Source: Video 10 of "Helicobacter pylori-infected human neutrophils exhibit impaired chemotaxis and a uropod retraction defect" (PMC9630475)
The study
The authors infect human blood neutrophils (PMNs) with the stomach bacterium Helicobacter pylori and examine how the cells migrate toward chemoattractants, comparing infection with drugs that act on the myosin II pathway.

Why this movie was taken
It is one of a set with and without infection and with different inhibitors, at 4 or 8 hours. Here the PMNs were infected with H. pylori (5 bacteria per cell) for 8 hours and treated with 25 µM Blebbistatin, a myosin II inhibitor. They were filmed in an EZ-TAXIScan chamber: cells are loaded in the top chamber and the attractant, fMLF (1 µM), is injected into the bottom chamber, so the gradient runs toward the bottom. Single panel, transmitted light, no fluorescent marker is described. Three images per minute for 60 min (about 20 s per frame, 181 frames). No scale bar or printed clock.

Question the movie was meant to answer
How do infected PMNs treated with Blebbistatin move in an fMLF gradient, and what shapes do they take over the hour?

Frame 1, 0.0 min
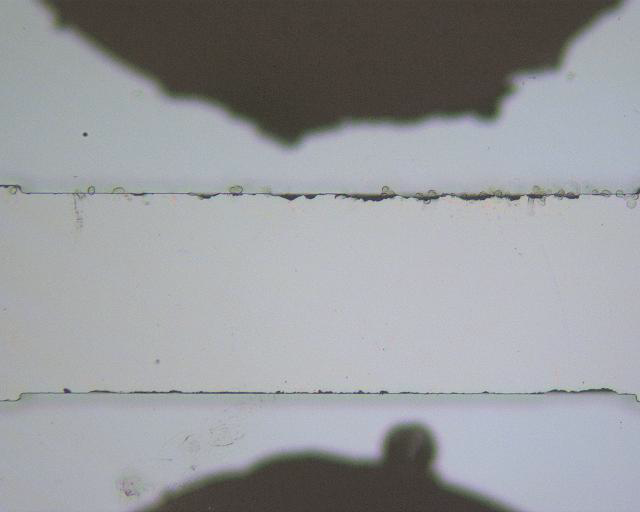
Human neutrophils, exposed to H. pylori for 8 hours and then treated with Blebbistatin, sit at the start of a chemotaxis assay. Most are lined up along the upper lip of the terrace, the shallow passage they must enter to reach fMLF diffusing from the lower chamber. The cells at the lip look round, with no clear front or tail, and the terrace beyond is essentially empty, so directed migration has barely begun. A few lie at or just past the lip; the faint streaks there could be thin, flattened cells or residue.

From other work, neutrophils sense fMLF through the Gi-coupled receptor FPR1. On the up-gradient side, PI3K and Rac drive branched actin into a leading lamella, while RhoA and ROCK activate myosin II at the sides and rear. Myosin contraction suppresses extra fronts, squeezes the cell body forward and detaches the tail (uropod).

Blebbistatin blocks myosin II's motor activity but should spare actin-driven protrusion. The experiment therefore asks whether infected cells can still polarize and climb the gradient without that contraction, or whether their rears stay stuck and stretch. This single frame cannot yet separate effects of infection from those of the drug.

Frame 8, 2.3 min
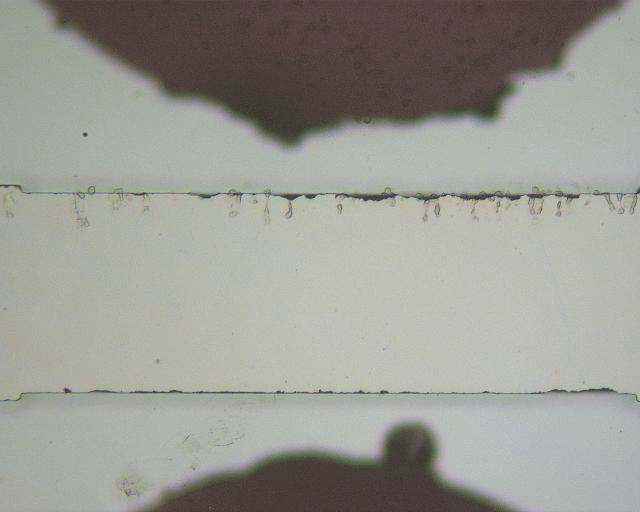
The infected neutrophils have polarized toward fMLF and begun entering the terrace, so their gradient sensing and actin-driven protrusion still work despite Blebbistatin. A few cells dip below the lip within the first minute. By 2.3 min well over a dozen extend roughly in parallel down the passage, while others stay round at the lip. The staggered starts argue against bulk flow and probably reflect fMLF reaching responsive cells through FPR1, with Rac and Arp2/3 building actin at the front.

Several cells have a rounded or broadened front joined to the lip by a narrow stalk, which lengthens as the front advances. This would fit weak rear contraction, with the front outrunning a tail that myosin II cannot readily pull free. But cells squeezing over the edge could also stretch briefly, and at least one compact cell already appears clear of the lip. Whether the stalks persist or retract will help separate these explanations.

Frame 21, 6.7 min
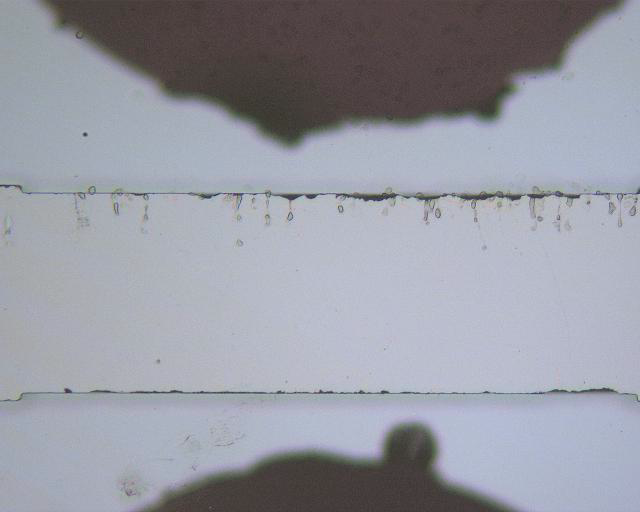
The neutrophils have started toward fMLF, but most have nearly stalled just inside the terrace, so initiating migration is not their main limit. Only two fronts get much farther, reaching about a quarter of the way across. One, left of centre, swells as a bulb on a pale stalk and pulls clear at about 4 min, leaving a smaller bulb on the stalk; it then advances with no visible tail. It is probably a front shed by its cell, though a whole cell that slipped free beside a neighbour is possible. The other front moves quickly until about 4.7 min, then slows. Its small, round tip trails a hair-thin thread back toward a cell near the lip.

Several stalks persist for more than four minutes, favouring failed tail retraction over a brief squeeze across the edge. With myosin II inhibited, actin protrusion can probably still draw the front forward while adhesions hold the rear, thinning the cell between them until, in places, the link gives way.

Tethering cannot be the whole explanation, because a few compact cells clear of the lip also scarcely advance. They may lack cortical squeezing or stable polarity, or infection may have reduced their motility; these remain guesses.

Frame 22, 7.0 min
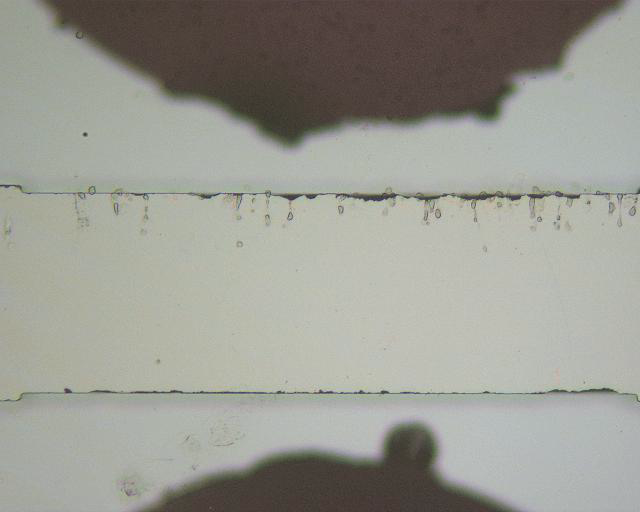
The infected, Blebbistatin-treated neutrophils barely move over these 20 s. The stalked cells keep their attachments near the lip, the compact cells beside them hold position, and the two leading fronts shift by no more than a small fraction of a cell length, too little to call a step. No new cell clearly enters the terrace.

In other work, neutrophils in fMLF gradients often crawl around 10 µm/min or more, which would carry a cell a few micrometres in this time, so the stillness fits the near-stall already described. One short interval cannot show whether it is lasting.

The thread behind the farther-right tip is harder to see now, but the lighting changed across the whole field, so this is not evidence that the tail has retracted or snapped. If the tip is a fragment with little cytoplasm, it might slow further. Renewed advance would not prove it intact, because neutrophil pieces without a nucleus can stay motile (PMC13419584).

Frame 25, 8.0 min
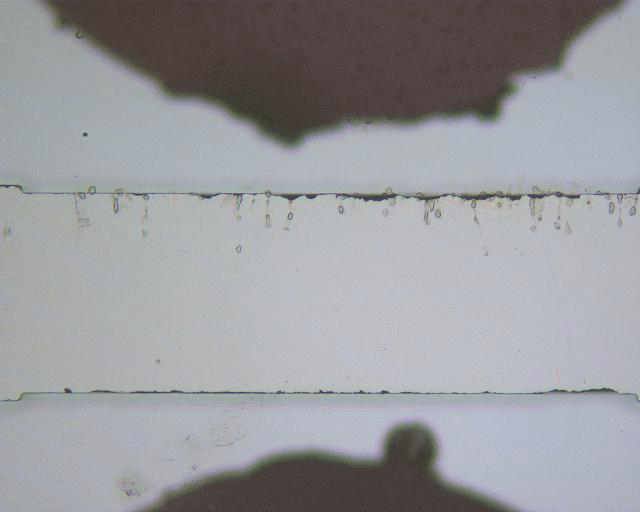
The two leading fronts are creeping toward fMLF again, while most infected neutrophils stay held just inside the terrace, so actin protrusion still works but yields little net travel. The free left-hand front gains over half its own length in the minute, in small steps. The farther-right tip makes a similar gain, but nearly all of it in the first 20 s, then pauses. Its hair-thin tether is visible again, which weakens the idea that it had snapped. The pause could reflect tether tension or a dwindling supply of membrane and cytoplasm at the tip; either is a guess.

Near the lip, stalks persist and a few cells lengthen or broaden at the front without clearly freeing their rears. That continues to fit protrusion without effective myosin II retraction, though infection could contribute.

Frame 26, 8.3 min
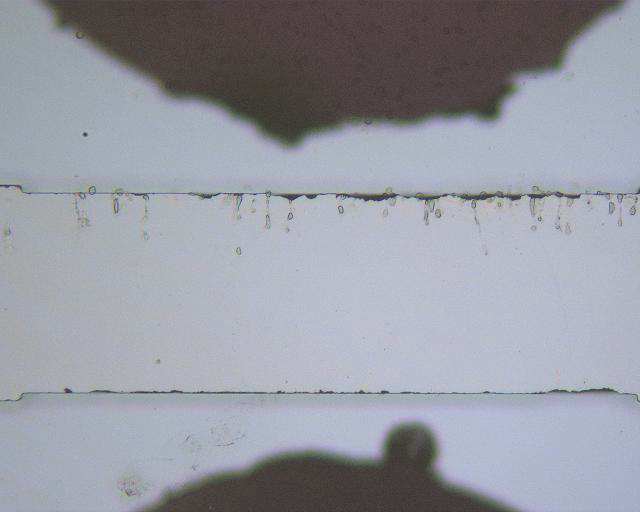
The infected neutrophils remain largely held near the lip, with only slight protrusion toward fMLF. The free left-hand front creeps on by a fraction of its length, and one tethered front farther left makes a similarly small gain. The farther-right tip holds position for another 20 s, with its thread still running back to the cell near the lip. This extends its pause and fits a tip limited by tether tension or by little material to build with, without telling the two apart.

The clearest change is in shape: a small front ahead of a compact, stalked cell, broad and flat at 8.0 min, is now narrower and rounder with almost no net advance. Its lamella has probably partly withdrawn or been rebuilt by actin turnover, which need not require myosin II, though a slight tilt or focus change could contribute. No stalk visibly releases, so rear retraction remains the likelier bottleneck for these tethered cells.

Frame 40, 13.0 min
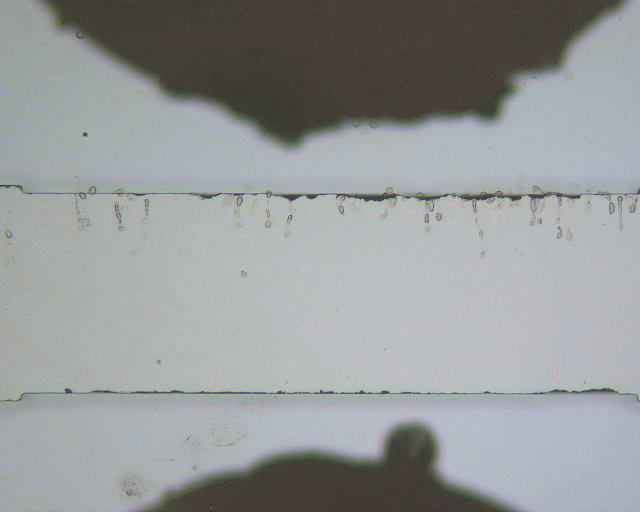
One free front keeps climbing steadily toward fMLF while most tethered neutrophils reshape in place, widening the gap between free and anchored parts. The left-hand leader, compact and without a visible tail, gains about three of its own lengths and is now roughly two-fifths across. Actin-driven crawling can therefore be sustained under Blebbistatin once no rear has to be pulled along, although, if it is a whole cell, it may simply be less inhibited or less affected by infection.

The long-threaded front fades and draws back slightly until about 11 min, then reappears as a distinct bulb, with a thickening along its thread, by 12–13 min. It ends with almost no net gain over its earlier reach. Cytoplasm has probably moved down the tether to refill the tip, which favours a continuous cell over a severed fragment.

Toward the left, another cell sends a small pale front well ahead while its body stays near the lip. Elsewhere several cells lengthen and become beaded, and at least one pale front withdraws or fades. Their rears remain anchored, consistent with weak myosin II retraction. Some compact cells also stay put, so tethering still cannot explain every stalled cell.

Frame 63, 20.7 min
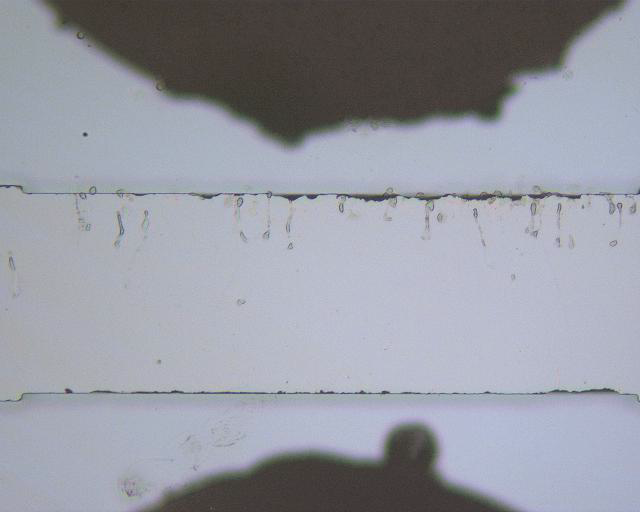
Front and rear remain poorly coordinated in the infected, Blebbistatin-treated neutrophils, and one stalk now snaps. Near the right end of the terrace, a bulb stretches its stalk from a body held at the lip; the stalk is thin but whole at 20.3 min, and by 20.7 min the bulb is free, leaving a pale remnant on the body. Without myosin II pulling the rear in, continued actin protrusion probably thins the tether until it breaks. The bulb is likely a fragment, since a rounded body stays behind.

The long-threaded tip first advances until about 16 min, then moves sideways as a compact body while the visible strand ends short of it. The link may have broken, but the strand's end still reaches toward the tip, so one too fine to see is equally possible.

Rears are not all fixed. At the far left, a cell's body moves forward several cell lengths behind a long, pale front, so some adhesions can release, perhaps through turnover or front-generated tension. Near the lip, several fronts extend a little on persistent stalks; one reaches its limit by about 15.7 min.

The compact leader keeps crawling, slowing modestly, and passes halfway across.

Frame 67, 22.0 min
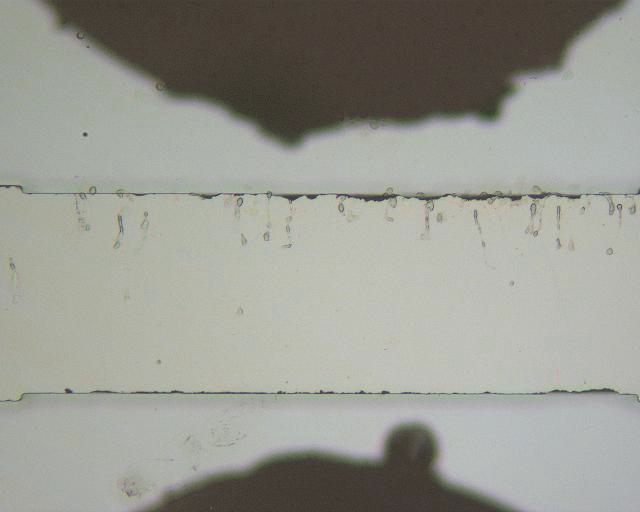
Freed fronts keep crawling toward fMLF under Blebbistatin, while stalked cells mostly hold position, so attachment at the rear still separates movers from stallers. The bulb that broke from its stalk near the right end at about 20.5 min now climbs steadily by one to two of its own lengths, while the pale remnant left on its body stays behind. It appears to speed up because nothing holds it any longer. The leader, also tailless, gains about one to two lengths. Both are small for neutrophils; pieces of neutrophil without a nucleus can stay motile (PMC13419584), though no nuclear marker confirms that here.

The tip of the long thread advances too: it stretches at 21.0 min, tapers at the rear by 21.3 min, then rounds up and nearly stops, which looks like a brief actin-driven crawl. The strand behind curves toward it but is visible only part of the way, so either it has broken or the last stretch is too fine to see.

Among the tethered cells, one front flattens sideways without real advance, consistent with protrusion continuing while the rear stays anchored.

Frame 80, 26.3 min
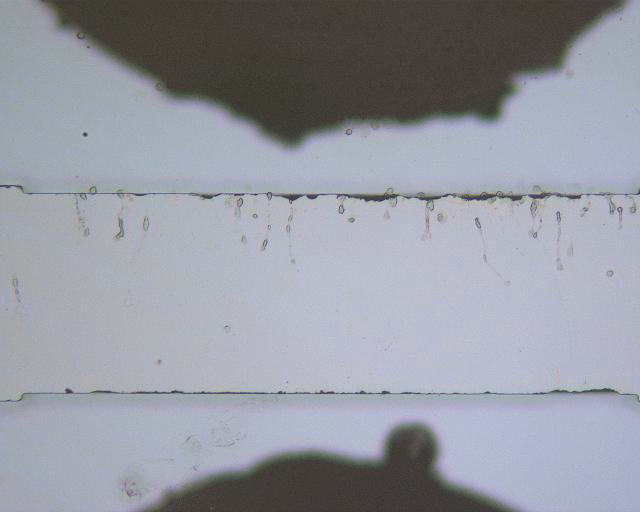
Long stalks are still growing in the infected, Blebbistatin-treated neutrophils, as fronts advance while their bodies stay near the lip. One stalked front toward the right side lengthens mostly before 23.3 min, then slows. Another, left of centre, holds until about 24 min, then advances by one to two cell lengths, leaving a beaded thread. Actin protrusion probably resumes in bursts when cytoplasm reaches the tip, while weak myosin II contraction fails to bring up the rear.

The long-threaded tip barely moves, but its link shows itself again: a straight, very fine strand bridges to it at about 24–24.7 min, and beads then run along it until the visible strand meets the tip at 26.3 min. The tip was therefore probably never severed, only joined by a tether too thin to see, and cytoplasm is now moving out along it.

Near the right end, the freed front crawls about three of its own lengths, while the leader slows after 23.3 min and veers sideways. Being untethered thus does not guarantee persistent direction. Near the lip, a pale patch becomes a compact body at 25.7 min, probably by rounding up or filling with cytoplasm.

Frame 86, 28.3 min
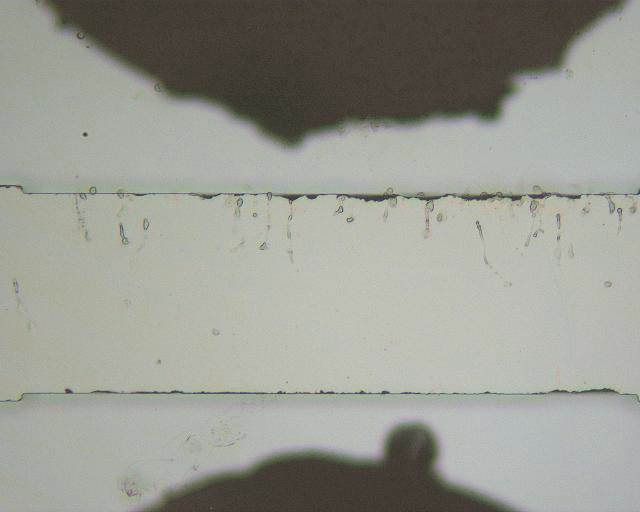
Several infected neutrophils spread their fronts instead of advancing, so actin protrusion and forward travel remain uncoupled under Blebbistatin. Toward the right, one stalked tip stays a compact bulb through 28.0 min, then becomes pale and flat by 28.3 min with no net gain. It has probably spread into a thin lamella or drained back into its stalk; illumination shifts, but nearby compact cells keep their outlines. Beside it, a stalked cell seems to gain a side extension from about 28.0 min, making its front look forked, but two neighbouring stalked cells overlap there, so this is not clear evidence of competing protrusions.

The long thread is now beaded nearly to its tip, which darkens briefly and barely moves; this fits a continuous tether carrying cytoplasm outward.

The two free fronts differ. The one near the right end advances steadily, by about one and a half lengths, while the leader stops climbing after about 27 min and moves sideways, so its sensing or polarity axis is probably unstable. At the far left, the pale front reaches farther ahead while its body stays put.

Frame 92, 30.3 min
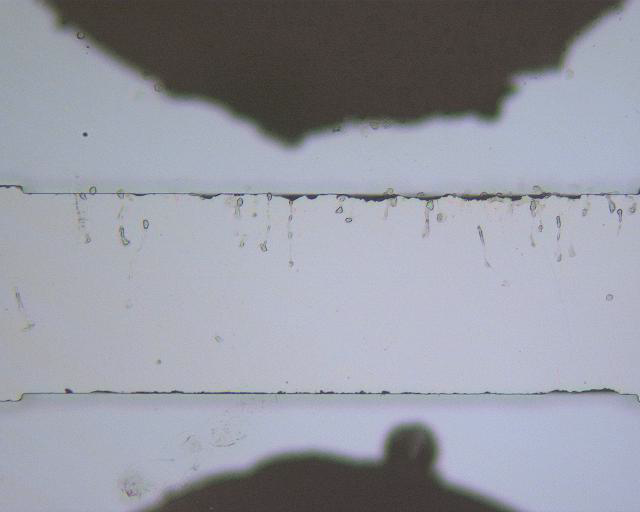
Fluid redistribution within stalked neutrophils now seems to change their fronts more than crawling does. The stalked tip toward the right, flat at 28.3 min, rounds into a bulb by 29.0 min, flattens again by 30.0 min and is compact at 30.3 min, with little net gain. Lamella spreading therefore looks reversible, probably as actin and cytoplasm surge into the tip and back.

The long thread's beads fade after 28.7 min while a small bulb forms where its thicker stalk ends. A faint strand still crosses to the tip at about 29.3 min, but by 29.7 min none is visible and the tip is pale and nearly stationary. Cytoplasm has probably drained back into the stalk, leaving a tether too thin to see, although a break cannot be excluded.

The cell that looked forked resolves into a compact body and a separate pale front, as two overlapping cells would.

Free fronts still respond to fMLF: the one near the right end advances steadily by about two lengths, and the leader resumes climbing after 29.3 min. At the far left, the body follows its spreading front by roughly a cell length, showing that rear movement can proceed despite Blebbistatin.

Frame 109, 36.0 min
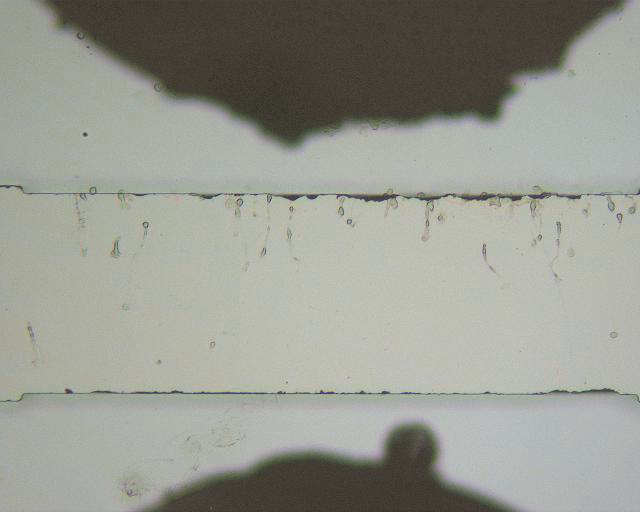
Slow rear retraction now accompanies front advance in some infected neutrophils, so Blebbistatin has not locked every tail. The body behind the long thread moves forward steadily by about two cell lengths while its pale tip gains almost nothing, so the distance between them shrinks. The fine strand between them is visible again from about 30.7 to 32 min and thickens later, so this is one continuous cell shortening toward its front. The tip briefly darkens at 35.0 min, which would fit a pulse of cytoplasm. At the far left, front and body move together by about five cell lengths, making this elongated cell the new front-runner. Adhesion turnover, front-generated tension or residual myosin II activity could free these rears.

Elsewhere tethering persists. To the right, a stalked front flattens and veers sideways around 33–34 min, then becomes compact and advances on a bent stalk, so its protrusion repeatedly changes form and direction.

The free front near the right end climbs about five of its own lengths at a steady pace. The former leader almost stops until about 34 min, then moves obliquely, again suggesting unstable polarity.

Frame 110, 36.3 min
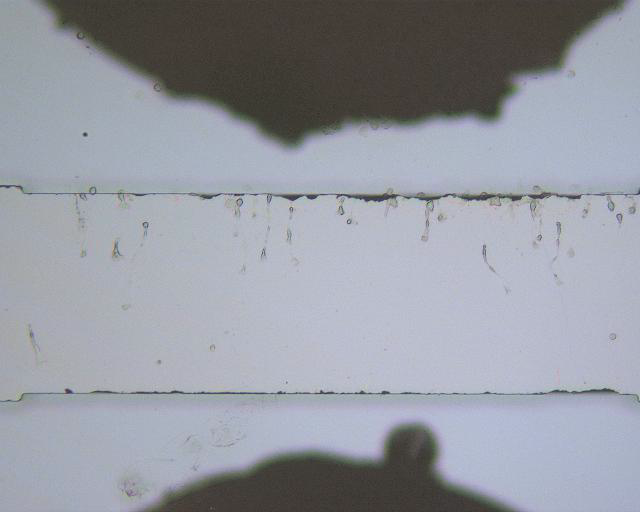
Actin protrusion is still lengthening the fronts of the infected neutrophils faster than Blebbistatin-treated rears follow. Right of centre, the curved, elongated cell with the long thread extends its pale tip by about half a cell length in 20 s while its body scarcely moves. The tip looks narrower and forked, which could mean competing protrusions under weak myosin II control or a lamella partly withdrawing; the field-wide lighting change makes so faint an edge uncertain.

Farther right, the cell on the bent stalk pushes a pale front slightly ahead of its last bead, while a new thickening appears at the bend. Cytoplasm has probably shifted along the stalk, though its direction cannot be read from two frames.

The former leader now moves straight toward fMLF by about half its length, so its weak climbing has not meant permanent loss of sensing. The free front near the right end makes a smaller gain. The far-left front-runner shows no clear advance.

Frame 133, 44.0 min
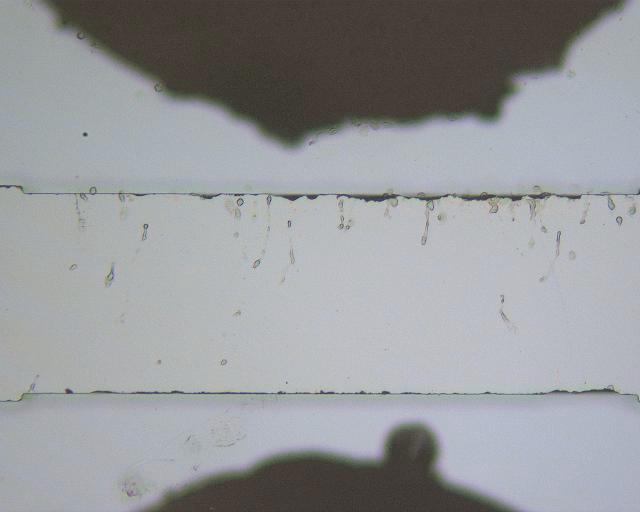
Both a whole-looking neutrophil and a shed front complete the climb toward fMLF under Blebbistatin, so blocking myosin II has not abolished directed crawling or every rear release. The far-left front-runner reaches the lower lip, passing through a compact, spiky form near 39 min before stretching again. The freed front near the right end climbs steadily, about one diameter a minute, and is no longer distinct from the lip by 44 min, while the body it came from is still near the upper lip.

Right of centre, the curved cell moves inchworm-like: its pale tip draws into a thick rod by 39 min, then its body advances several cell lengths before a thin front reappears. Cytoplasm probably flows into the front as rear adhesions turn over, with residual myosin activity possible.

More fronts run ahead of their cells. Left of centre, a pale tip leaves its stalk at about 36.7–37 min and crawls obliquely forward as a small body without a visible link. At the left, another small front moves away from the lip with only a faint strand behind it. Other stalks persist, and the bent one swings its front sideways with no net gain. The former leader veers sideways, then stalls after about 39 min, so being untethered does not ensure arrival.

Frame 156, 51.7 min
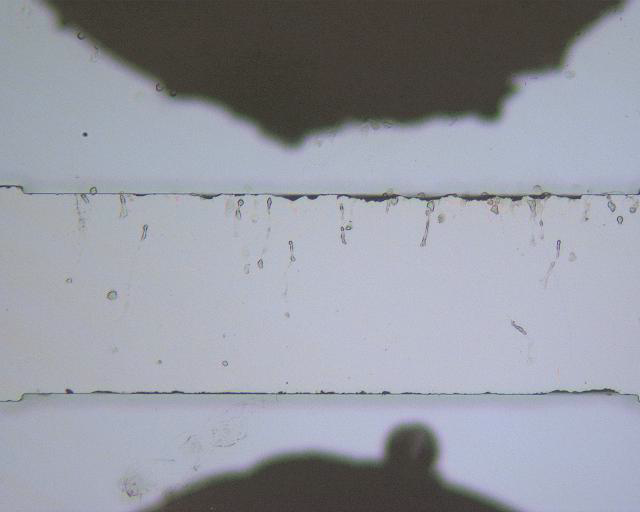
Several infected neutrophils now pull the rear up toward a front already laid down, so Blebbistatin has slowed tail retraction without stopping it. Left of centre, a stretched cell sends a pale front ahead as a small body by about 46.7 min; beads appear between them, so a fine tether probably persists. The cell's rear moves forward steadily while the thicker part ahead of it stays put, so the cell shortens, perhaps through cortical tension or residual myosin.

Right of centre, the curved cell repeats its inchworm pattern: its rear closes up into a short rod behind a faint new front. Farther left, an elongated cell advances two to three cell lengths, mostly after 48 min, and ends round, perhaps between protrusions. Beside it, another cell's pale front creeps on along a very long, beaded strand whose body stays in the upper part of the terrace.

The small free body left of centre climbs to about three-quarters of the way across by 47.7 min, slips back slightly, then vanishes between 50.0 and 50.3 min. It may have detached, lysed or recoiled on an unseen tether.

The far-left front-runner disappears at the lower lip, probably having crossed it. Near the upper lip most stalks persist; one beaded front extends only after 49 min, again showing late bursts.

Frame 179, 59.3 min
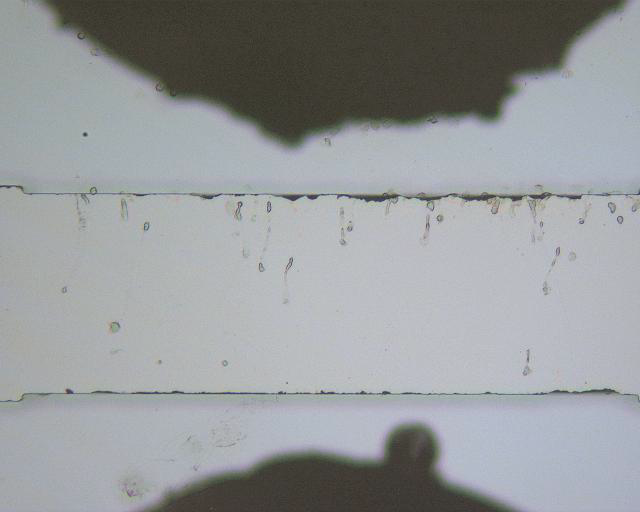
The infected neutrophils end the hour still able to crawl toward fMLF under Blebbistatin, but only a few do so while most stay near the upper lip. Right of centre, the curved inchworming cell straightens along the gradient by about 55 min and climbs until 56.7 min, then nearly stops short of the lower lip with a bulbous front and thin tail. The round cell at the left climbs steadily for about three diameters; it was therefore not simply stalled. The pale patch ahead of it probably belongs to a neighbour: a beaded strand runs from a body in the upper terrace and curves toward the patch, fading short of it. Front and body of that neighbour now lie about three-fifths of the terrace apart.

That body rounds up without net gain while its far front stays put, so residual cortical tension can reshape a rear without bringing it forward. Farther right, a pale front advances and fills into a bulb on its stalk as the body barely follows, consistent with cytoplasm flowing forward.

Left of centre, the small body ahead of the stretched cell moves back and now visibly ends a pale strand from its parent, so the tether can also shorten. At the left, the small front that left the lip region stops rounded after about 54.7 min.

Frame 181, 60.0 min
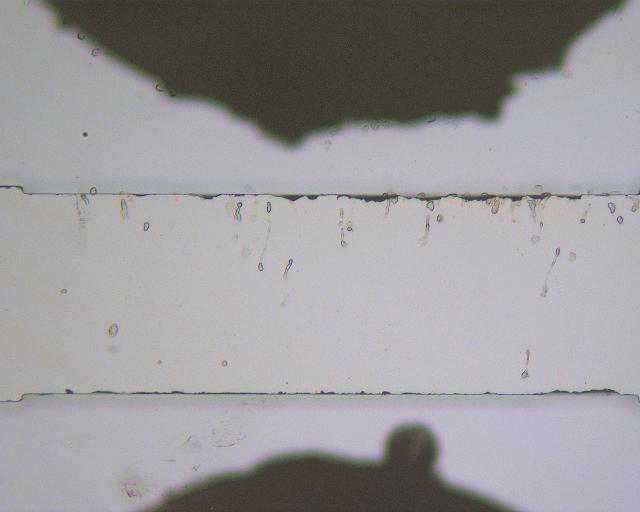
Actin-driven fronts are still reshaping as the hour ends, but in most infected neutrophils this yields little travel under Blebbistatin. Right of centre, the inchworming cell's bulb narrows and edges toward fMLF while its tail end stays put, so it has not stopped completely. Farther right, the stalked cell's bulb collapses into a tapered tip with only a slight advance. Cytoplasm has probably redistributed along the stalk, as in the earlier reversible fronts.

Near the upper lip, one pale front turns from a streak into a rounded, flat patch, probably a spreading lamella, though a small focus shift could exaggerate it. The round cell at the left elongates by 60.0 min toward the pale patch ahead, which also rounds up and shifts slightly; that patch is more likely the far front of the neighbour whose long strand curves toward it.

Over the hour, sensing and protrusion persist while rear retraction stays slow and uneven. In the companion movies, uninfected neutrophils under Blebbistatin make similar long stalks, while infected cells without the drug travel mostly compact, so the stalks follow the drug.

